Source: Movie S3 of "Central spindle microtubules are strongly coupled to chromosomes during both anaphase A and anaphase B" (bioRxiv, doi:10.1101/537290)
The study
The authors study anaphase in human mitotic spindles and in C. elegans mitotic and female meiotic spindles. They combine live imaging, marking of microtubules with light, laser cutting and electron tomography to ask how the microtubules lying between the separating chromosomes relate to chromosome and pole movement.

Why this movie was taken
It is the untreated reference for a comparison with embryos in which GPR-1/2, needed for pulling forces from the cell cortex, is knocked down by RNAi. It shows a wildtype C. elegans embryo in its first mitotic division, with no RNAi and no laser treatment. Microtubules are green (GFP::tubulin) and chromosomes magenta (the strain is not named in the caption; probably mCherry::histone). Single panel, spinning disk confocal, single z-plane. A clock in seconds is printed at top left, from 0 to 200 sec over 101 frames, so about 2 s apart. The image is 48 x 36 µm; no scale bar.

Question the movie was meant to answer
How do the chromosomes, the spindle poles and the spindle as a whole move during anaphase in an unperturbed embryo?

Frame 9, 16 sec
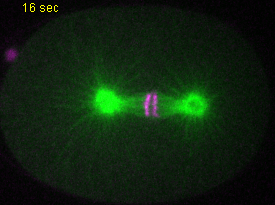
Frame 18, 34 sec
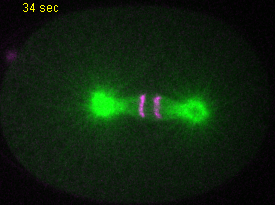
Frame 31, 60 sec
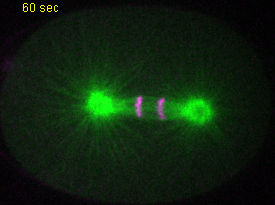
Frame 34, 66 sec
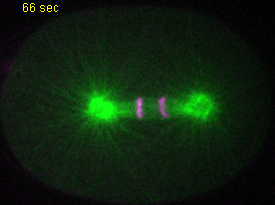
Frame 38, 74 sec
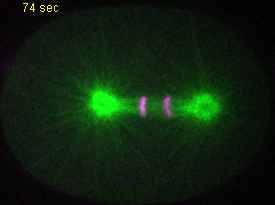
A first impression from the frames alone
A poleward hook is present from the first moments of anaphase and lasts about 100 s on one edge, whichever way the spindle swings. Seen: the notes describe the hook mainly at 102-122 sec, but the close-ups already show that edge bent toward the pole at 16-28 sec. It recurs at 34-56, 74-96 and 108-126 sec, through swings in both directions. It lies on the side of the plate where the first gap opened at 8-10 sec. A feature fixed to one edge since sister separation argues against swing-induced tension as its main cause. Inference: one peripheral holocentric chromosome or chromosome end may have separated first, or may have shorter or stronger pole links, and kept that lead. Packing of a long chromosome arm is an alternative.

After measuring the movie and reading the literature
Rear chromosome set stays tilted, ignoring spindle swings
In one normal worm embryo the lower edge of the rear chromosome set stayed nearer its pole for about 110 seconds whichever way the spindle swung, but most of this is a steady tilt that a second embryo also shows, and a one-sided hook is clear only in the first seconds.

The claim was a hook on one edge of the posterior chromosome sheet, fixed from sister separation and blind to the swinging of the spindle. The second half holds; the first half holds only in part.

I straightened each frame onto the line between the poles. In 56 of 56 frames (9-64) the lower edge of the posterior plate lay nearer its pole than the plate centre, by 0.38 µm, about ten times the frame noise, at three thresholds. The sister plate, on the same axis, shows no difference between edges, so a misplaced axis is not the cause. The lead is equal when the spindle turns either way or rests. One tilt-velocity correlation is weakly positive (p 0.02, uncorrected); no other reached that level.

But this is mostly not a hook. When the plate's tilt is removed, the lower edge bends more than the upper in only 21 of 56 frames, or 37 of 56 by the pole-facing contour, and late on the upper edge bends more. The plate is a tilted C, with both limbs poleward at frames 17-40. A one-sided spur is seen at frames 9-13; over frames 9-16 it is one-sided in 8 of 8 frames by contour but 4 of 8 by midline. The first gap opened inside the lower third, with the rim still closed, which speaks against a rim that parted first. The end at frames 65-67 comes close to a likely focus shift.

Is it special? The tilt is not. The posterior plate in Movie S4, without cortical pulling, kept its lower edge ahead for 56 frames by 0.35 µm and then reversed; its anterior plate kept the upper edge ahead for 80 frames. S5 has a lasting lead on the anterior plate; S6, before its cut, has almost none. The spur was seen in none of these three.

My reading is ordinary packing: a slightly tilted, bowed sheet of rod-like chromosomes in one optical slice, with one arm sticking out early. This cause is inferred. Chromosome identity and attachment cannot be tested here; tubulin on the lower flank is hardly brighter than on the upper.

The source paper averages distances, and I found no mention of plate shape; its control picture appears to be another embryo, and its tomograms show lumpy plates. Nine searches found no report of a lasting edge lead. The nearest opened work, a review of holocentric chromosomes moving broadside, leaves only this measurement in one wildtype embryo as new. Three-dimensional imaging with one marked chromosome would decide the rest.

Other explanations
(a) One peripheral chromosome or end keeping a lead by early separation or stronger pole links: 10%. For: early spur at frames 8-13, side kept. Against: rim still closed when the first gap opened; tilt-free hook not one-sided (21 of 56); tubulin poleward of the lower flank at most 102 v 88 and near equal at 24-31 and 51-57; no matching lead in the sister plate (0 of 56). Tests needed but impossible here: 3D histone imaging, a chromosome marker, a kinetochore marker, tomography.
(b) Developmentally timed tilt and reversal of the posterior plate, shared by S3 and S4 (2 of 2 uncut movies): 5%. For: reversal at frame 65-66 in both. Against: in S3 it comes with a likely focus shift; two embryos; left-right image orientation is arbitrary.
(c) Cupping around the pole: predicts 0.19 µm at each edge, like the upper lead at 17-40 (0.17 µm), but the anterior plate bows the opposite way. 5% as main cause.
(d) Swing-induced bending: 3%. Against: equal lead in both rotation directions, same tilt in quiet S4. For: one weak tilt-velocity correlation (r 0.42, p 0.02).
(e) Axis error, noise or threshold: 2%. No duplicated frames.

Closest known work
Nearest opened: PMC3401891, review: holocentric chromatids attach along their length and move broadside and parallel, possibly as rigid rods. Same: the moving sheet. Differs: no edge lead or plate tilt. 
PMC5437269 (opened): zygote tomography; 6-50 kinetochore microtubules per chromosome, scaling with chromosome area. Same: attachment number varies by chromosome. Differs: no anaphase edge lead.
PMC12621997 (opened): anterior set moves farther poleward and faster than posterior in zygote anaphase. Same: anterior-posterior difference. Differs: whole sets, not edges.
PMC10634869 and PMC13448692, opened: no plate bending found with the words tried. PMC6303103 and PMC4214429: not opened.
Left as new: only a measured, steady plate tilt and C shape in 1 wildtype embryo, with the tilt also in 1 RNAi embryo.

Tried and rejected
Swing direction and shift tests; axis-error control; equal-distance cupping; thresholds; tubulin on the two flanks, small and inconsistent; tilt-removed midline and contour hooks, and run lengths in S4. The edge measure does find a visible case (S5 anterior upper edge). My first draft said that no other movie repeated the pattern; the run-length test showed that S4 does share the tilt. An earlier hook measure used different fit ranges for the two edges; a check uses the same range.

